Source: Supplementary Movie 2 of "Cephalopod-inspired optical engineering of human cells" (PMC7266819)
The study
The authors transfect human embryonic kidney (HEK) 293 cells with a vector for histidine-tagged reflectin A1 (RfA1), a protein from the squid Doryteuthis pealeii, and study what its expression does to the cells and to the way they interact with light.

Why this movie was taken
It follows light passing through living RfA1-transfected cells over time, about 24 h after transfection. The cells are on a coated glass-bottom dish and imaged by transmission-mode low-coherence quantitative phase microscopy (633 nm light). There is no fluorescent label: colour is the calculated optical pathlength, from dark blue (low) to dark red (high), and depends on both thickness and refractive index, so it does not by itself identify reflectin or show which cells express it. Single panel; colour bar at right in nm, with ticks from 0 to 300. One map per minute for about 2 h, played at 10 frames per second; no clock is printed. White scale bar 10 µm.

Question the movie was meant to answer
How is optical pathlength distributed within these cells, and does that distribution change over time?

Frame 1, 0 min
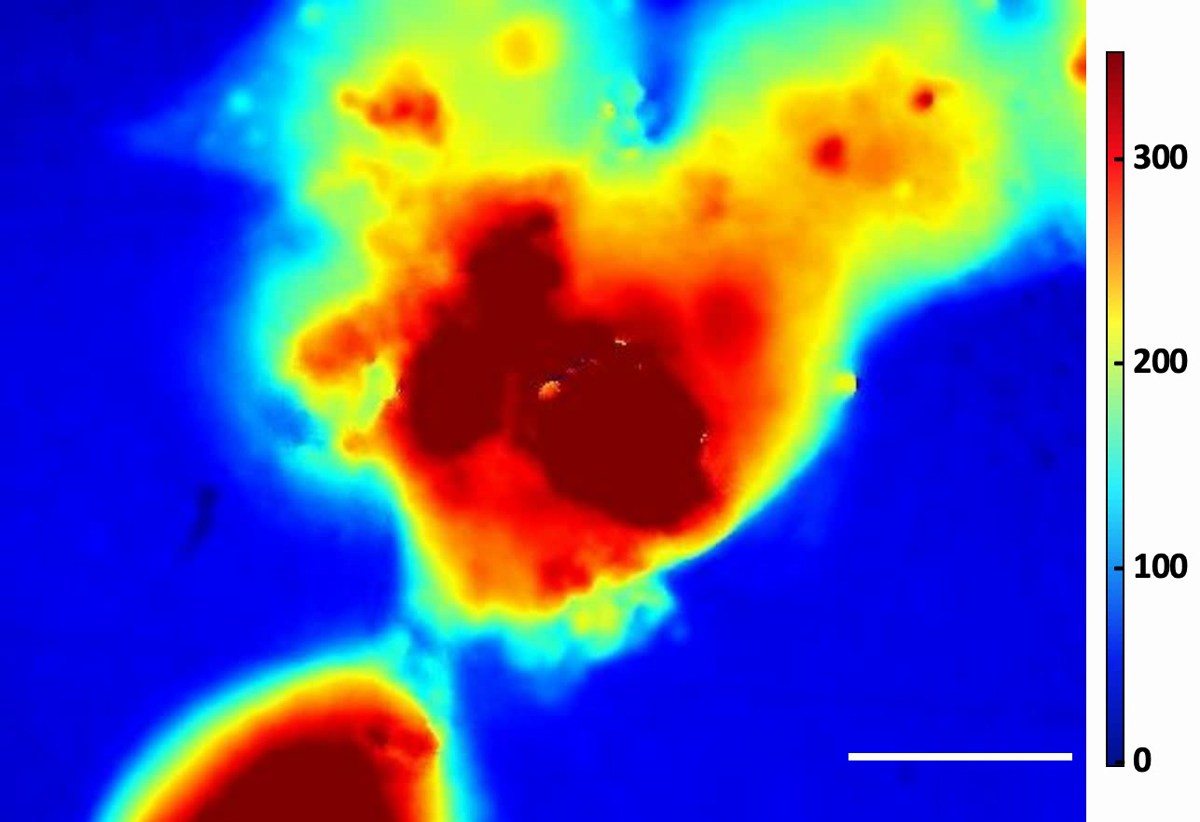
These are human embryonic kidney cells, which grip the dish with thin, spread margins and pile most of their cytoplasm and organelles around the nucleus. About a day before, they were given the gene for reflectin A1. In squid skin cells, reflectins assemble into dense, high-index structures that scatter or reflect light; in these cells, any reflectin made could likewise pack into protein-rich bodies. Optical pathlength rises with both cell thickness and the density of cell material, so the movie tests whether optically dense regions exist and whether they stay put or are rearranged.

At the start, the central cell mass is strongly uneven. Its thin outer cytoplasm delays light by about 100–200 nm, while its core exceeds the top of the scale, near 350 nm, in a body roughly 8 µm across and adjoining lobes. The steep borders of these domains suggest locally packed material, possibly reflectin-rich, but stacked organelles or sheer height could contribute. The nucleus probably lies mainly beside the core: a round disc about 2.5 µm wide next to it looks like a nucleolus, and the authors' phase movie of the same cells shows a smooth domain there with similar discs. A mostly cytoplasmic core would suit reflectin A1, whose condensates stayed out of the nucleus in related HEK-293T cells (PMC9259870), but does not prove it. Compact dense spots in the thinner cytoplasm could be vesicles, lipid droplets or small aggregates. The specks inside the core are probably phase-calculation errors. The cell keeps spread, ragged margins, whereas its neighbour has a smooth, domed edge and looks more rounded. One map cannot yet show movement.

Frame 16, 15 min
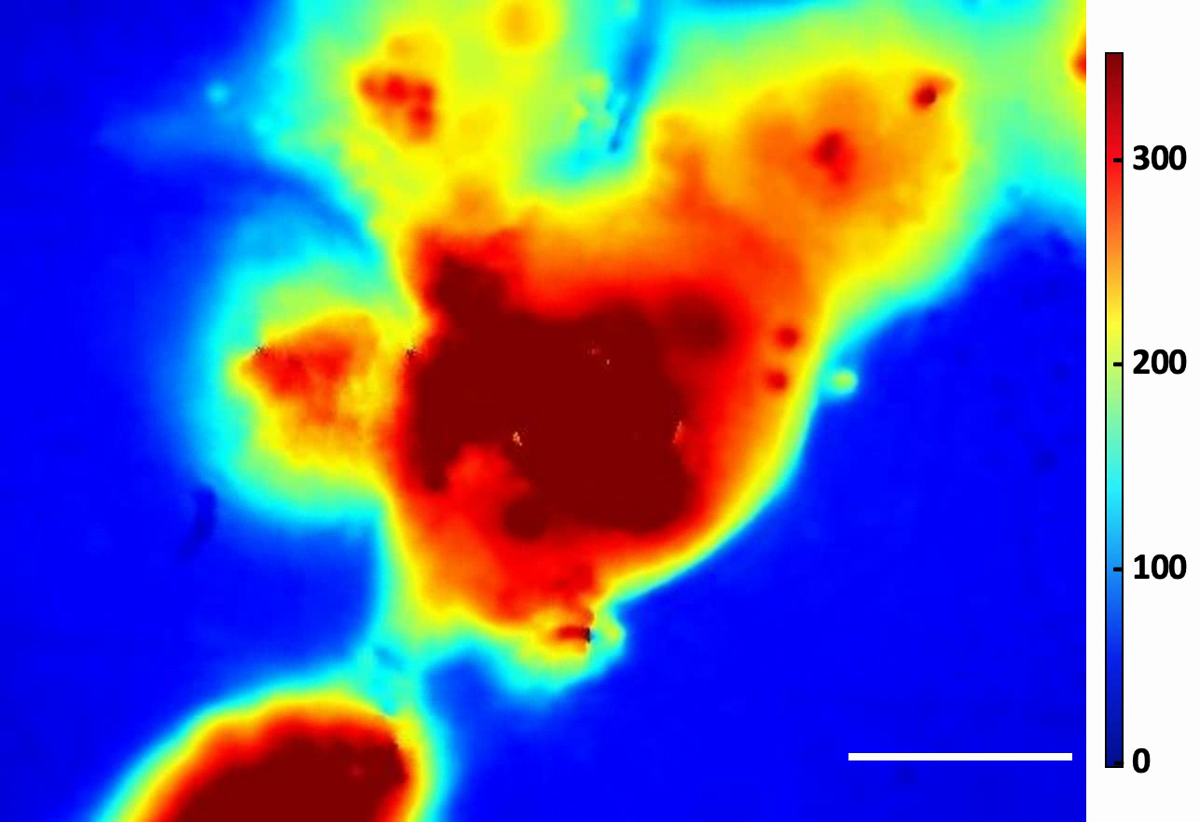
The central cell is drawing its contents together and reshaping its edges, mostly after 12 min. Its upper dense lobe shortens toward the core, and the two dense domains merge into one area above the scale. Optical pathlength also rises to nearly 300 nm in the cytoplasm toward the upper-right extension, so material is being redistributed or the cell is locally thickening. Actomyosin contraction probably drives this. New reflectin is not needed to explain a change this fast, and saturation hides whether the dense bodies truly fused.

The ragged left margin gathers into a smooth lobe, separated by a cleft from the upper lamella, while the lower fringe narrows and thickens like a retracting ruffle.

Two compact spots, distinct by 12 min, travel about 5 µm toward the right margin in the next 3 min, staying about 2 µm apart. They are probably vesicles or droplets moved by motors or cytoplasmic flow. The brief hole in the core at 2 min was a phase error.

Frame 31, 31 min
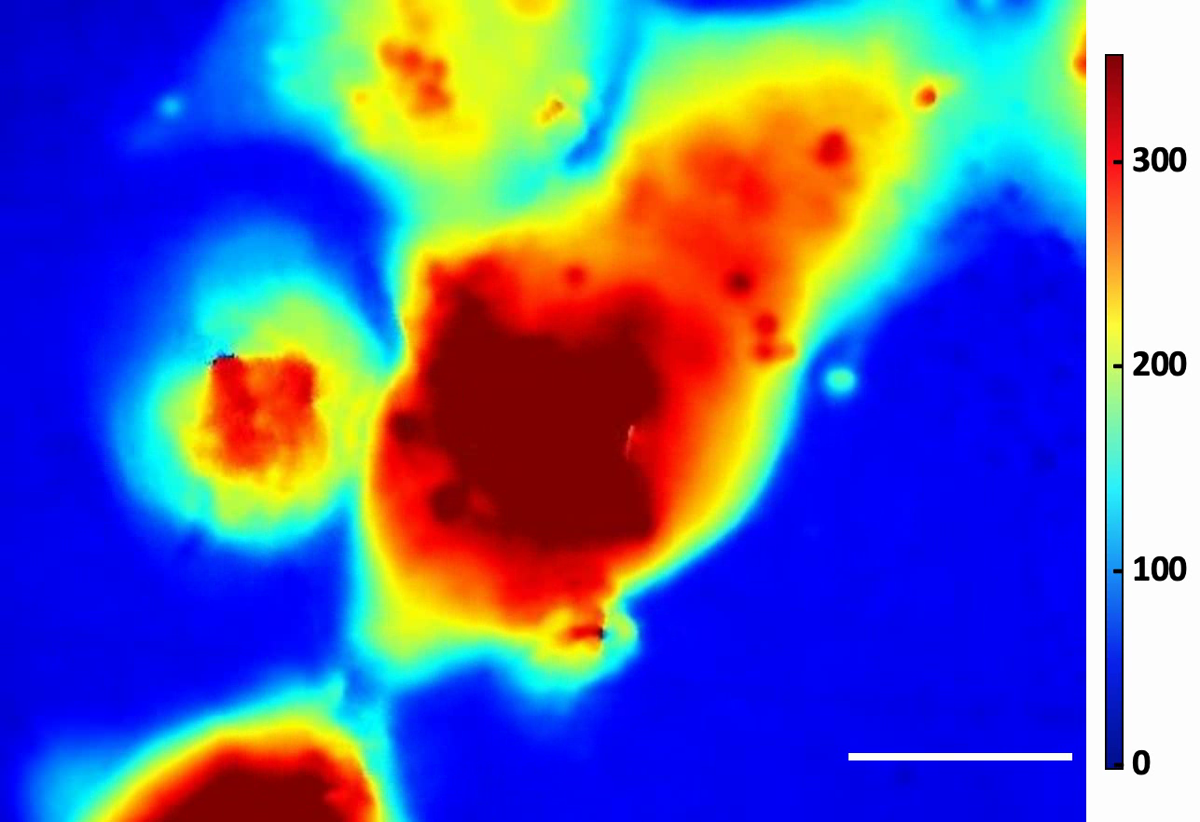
The cell keeps pulling itself into a compact shape. The left lobe rounds up and shifts about 3 µm outward, its cleft from the upper lamella deepens nearly to background, and only a bridge of about 200 nm joins it to the main mass. This looks like a bulge filled by contractile pressure, though it could be a separate small cell. The dark break in its centre at 25–28 min is a phase error. The upper-right extension narrows as its right margin draws in and its middle thickens, while the upper lamella thins where it meets the cell and may belong to a neighbour.

The core stays above the scale, but a piece on its left side separates by 25 min and shrinks, so the earlier merger was probably overlap rather than fusion. A round body, 1–2 µm across, drifts left intact. The paired spots separate by 18 min, one apparently moving about 4 µm along the margin while the other barely shifts. This favours independent motor transport over bulk flow. Two spots in the extension hardly move, so they are probably anchored.

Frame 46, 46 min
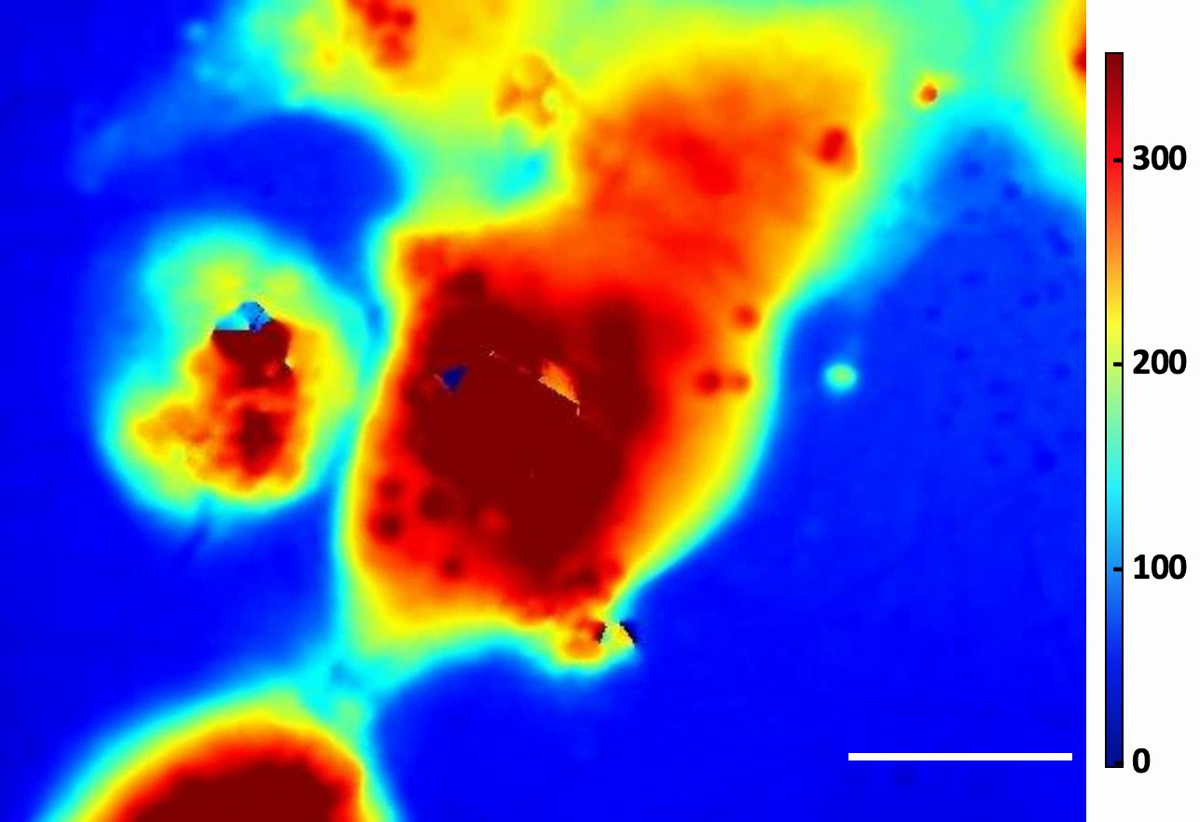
The rounded body on the left now behaves more like a separate small cell than the pressure-filled bulge I favoured earlier. Its bridge to the main cell falls from about 210 to 170 nm by about 41 min, leaving a narrow cleft but no clear break. Its own centre climbs from about 300 nm to above the scale while its footprint stays near 110 µm², so its contents are probably being stacked higher or packed centrally without the whole body drawing in. The sharp-edged patches inside it and the core are phase errors.

In the main cell, the core keeps its high pathlength while small bodies gather along its lower border. One obvious round body at its lower left at 39 min becomes several by 46 min, each about 1–1.5 µm across. A second slides in beside the first by 42 min and others come out from the core's lower edge, so these look like arrivals, not fragments of one body. Two more run about 5 µm along the right margin to the lower tip between 41 and 44 min, a speed and path that suit motor transport. Vesicles, lipid droplets or reflectin-rich bodies would all look like this, and new assembly cannot be excluded.

The upper neighbour meanwhile extends a thin lamella to the left. The slit between it and the main cell's extension closes to a small pocket of about 120 nm within a contact of roughly 170–200 nm, consistent with spreading and overlap there.

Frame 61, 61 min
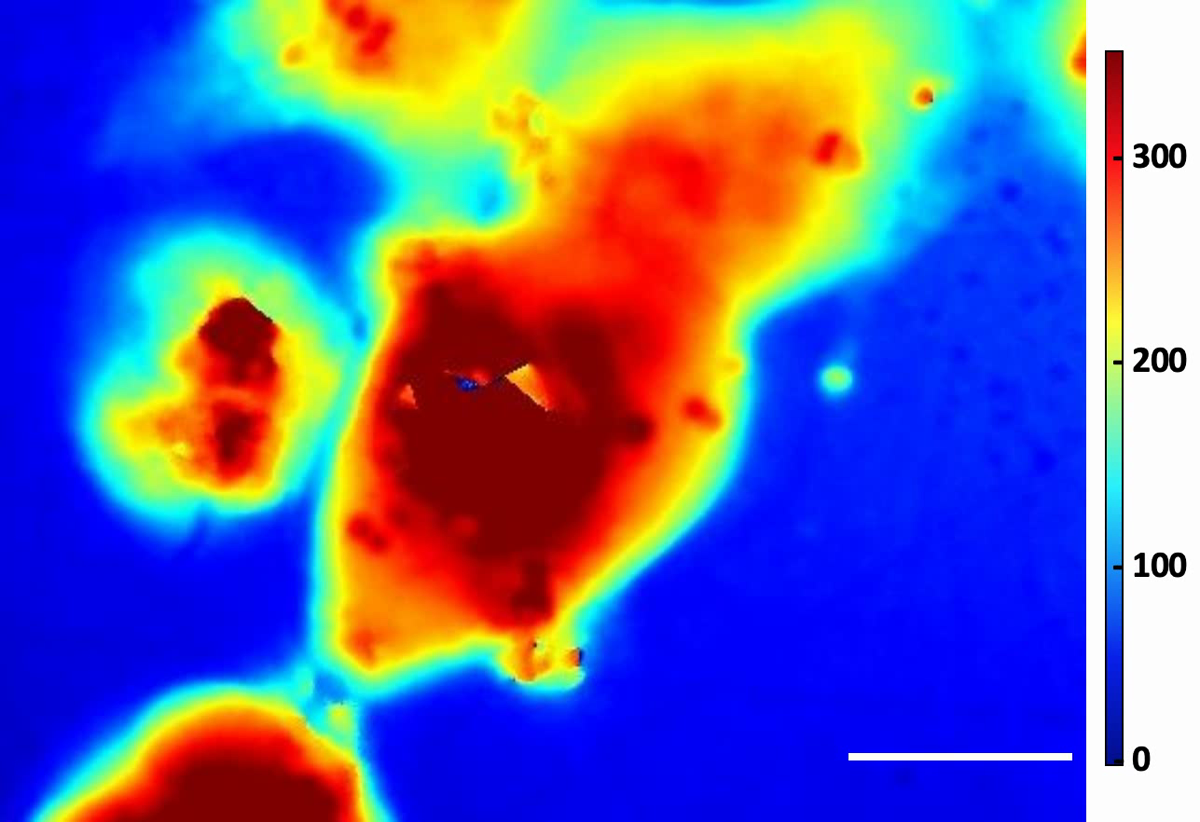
The main cell keeps its optically dense core in place while small bodies move around it, so its large-scale pathlength pattern is far more stable than its fine detail. One round body at the core's upper edge moves about 3 µm toward the extension by 49 min, pauses, then covers another 4 µm or so by 53 min before being lost from view by 59 min. That run-and-pause behaviour suits motor transport along microtubules. The lower-left bodies cluster into one dense patch at 51–56 min, then resolve into two smaller ones, which points to transient contact or overlap, not lasting fusion. This argues against steady growth of reflectin aggregates there, though their identity remains unknown.

The cell's lower half shifts about 1 µm toward the rounded cell, drawing in its right margin, probably by uneven adhesion and contraction. The neighbour below pushes out a thin dome at 51 min that is gone by 53 min, typical of a pressure-driven bleb retracted by cortical actomyosin.

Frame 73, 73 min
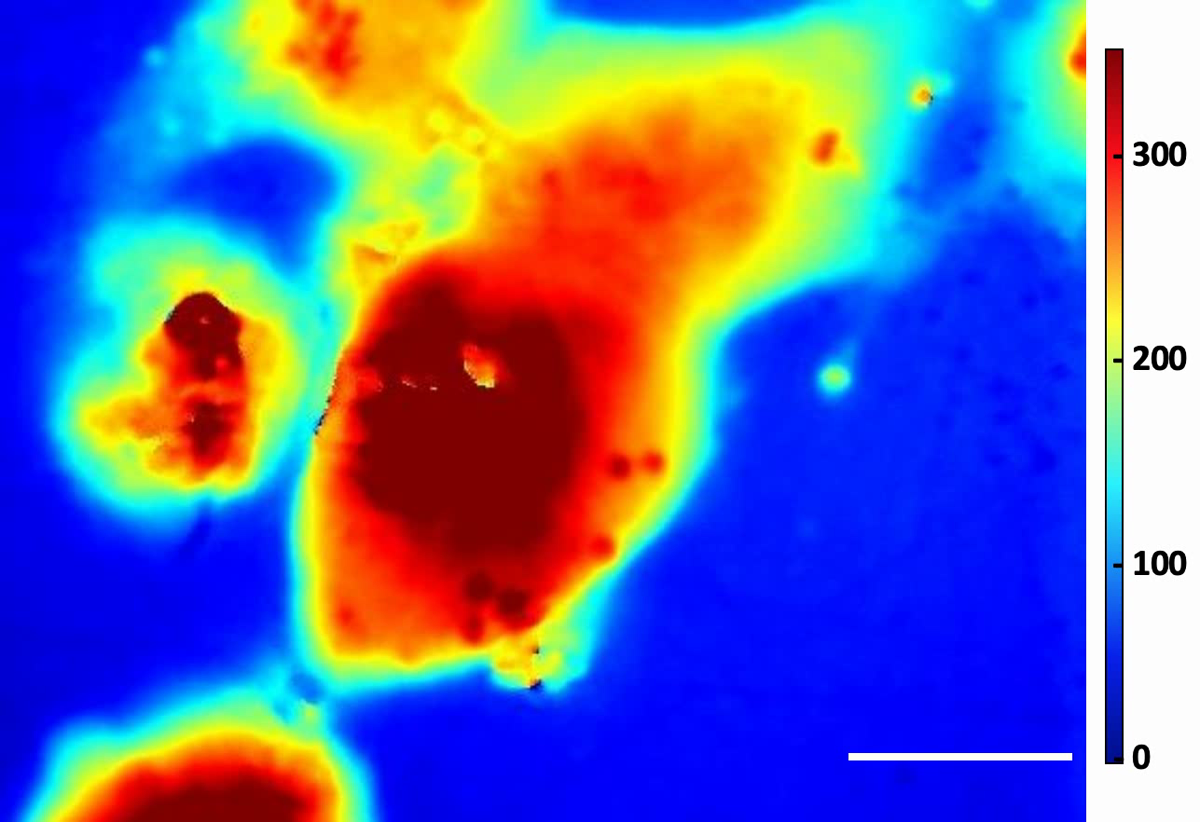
The main cell slowly hauls its body toward the small rounded cell while staying anchored at the far end of its extension. The core shifts about 1.8 µm and both side margins about 1.2 µm, somewhat faster than before, and the rounded cell moves about as far in the same direction. The extension's two fixed spots and a speck outside the cell hardly move, so this is not stage drift. The extension's middle drops slightly from about 300 nm, probably thinning as contents are drawn or stretched. The core still exceeds the scale.

The gap to the upper neighbour fills to about 175–200 nm, most clearly after 70 min, suggesting continued spreading and overlap.

Inside the cell, cargo is delivered to the lower tip. A dense body about 1 µm wide leaves the group near the right margin at 67 min, skirts the core and covers about 9 µm to reach the tip by 72–73 min, while its former neighbours stay nearly in place. This strongly favours individual motor transport over bulk flow. At the tip, one rounded dense body about 2 µm across, seen through 71 min, gives way to a group of about three at 73 min. At least one of these is the new arrival and another comes from the lower left, so the group does not by itself show one body splitting. A second body then parts from the right-margin group and slides 3–4 µm down the edge by 73 min, and the lower-left pair separates and fades.

The lower neighbour again pushes out transient domes, at 65 and 69 min, supporting repeated blebbing.

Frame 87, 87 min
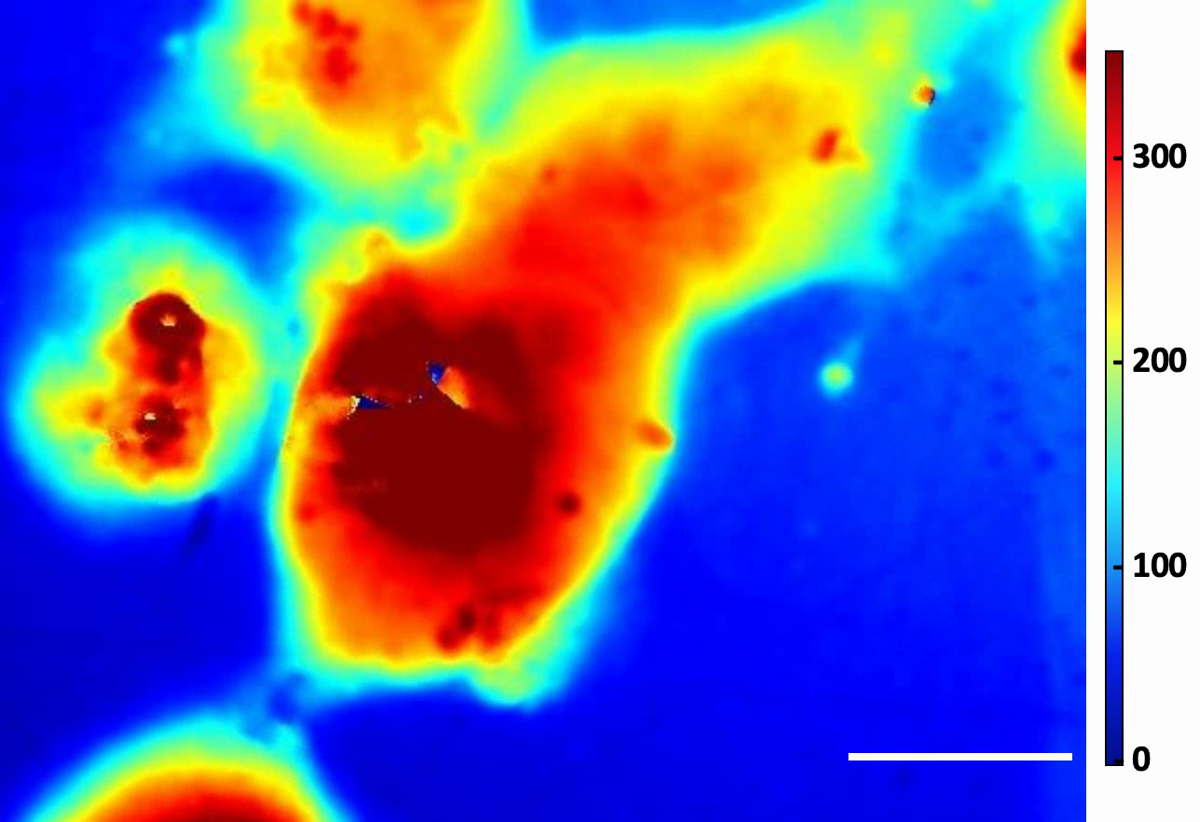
The main cell and the small rounded cell keep migrating together, at a steady or slightly slower pace. The core moves about 1.3 µm toward the rounded cell, both side margins about 1 µm, and the rounded cell about 1.5 µm the same way. The extension's outer spot and the speck outside the cell stay put. Because leading and trailing margins advance equally, the cell body is translating as a unit, pulling on its anchored extension; contraction and adhesion turnover could both contribute. As it moves, the bridge to the lower neighbour thins from about 120 to 75 nm, so that contact is weakening.

The upper contact reverses. Pathlength in the gap falls from about 160–200 to 130–150 nm, clearest from about 82 min, so the overlap I inferred was temporary; the cells are probably pulling apart.

The core stays above scale. Sharp-edged phase errors recur along one line across it, possibly marking a steep step between two dense domains.

Of the bodies near the right margin, one reaches the edge by 75 min and stays there, where it and a second body overlap and part again. Another keeps close to the moving core, sliding about 1.5 µm downward. The lower-tip bodies spread into an arc by 80 min, then regroup, still without lasting fusion. The lower neighbour forms transient lobes on opposite sides at 80 and 82 min, consistent with continued blebbing.

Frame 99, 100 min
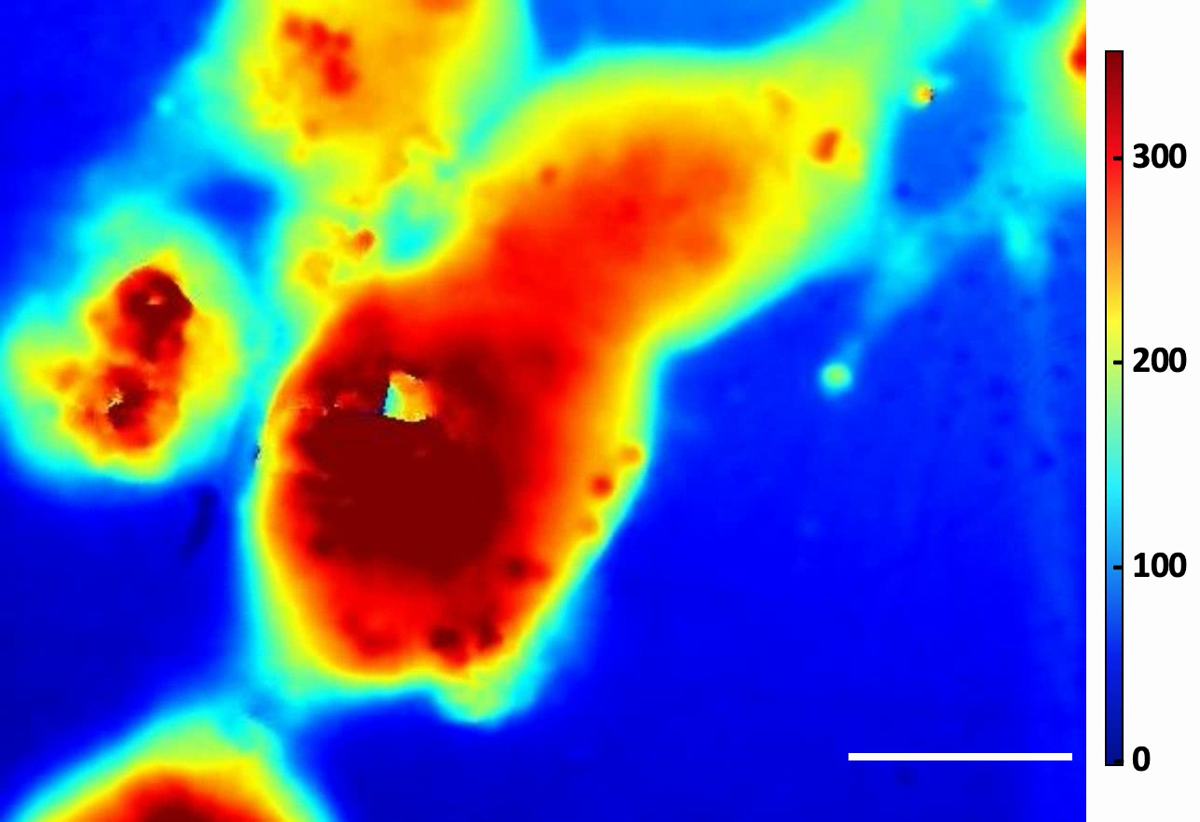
The main cell continues to haul itself toward the small rounded cell, shifting its dense contents to that side and the lower end. Its core moves nearly 2 µm, sideways and downward, and its left margin advances about 1 µm, while the extension's outer spot stays put. Cytoplasm below the core rises from roughly 270 to 300 nm as the core's upper lobe shrinks below saturation and the far extension thins slightly. This suggests redistribution rather than net gain, though saturation hides the total.

The upper contact rebuilds from about 94 min: a bridge of about 200 nm partly surrounds a thinner pocket, so the earlier separation was not lasting.

Beyond the extension, the thin sheet becomes fainter and leaves strands reaching the outside speck, probably retraction fibres. That speck may therefore be an adhesion-linked tip, not debris, although it remains fixed.

A margin body slides about 2.5 µm downward by 89 min; bodies there crowd together at 98 min, then form a row by 100 min. Their regrouping again argues against lasting fusion.

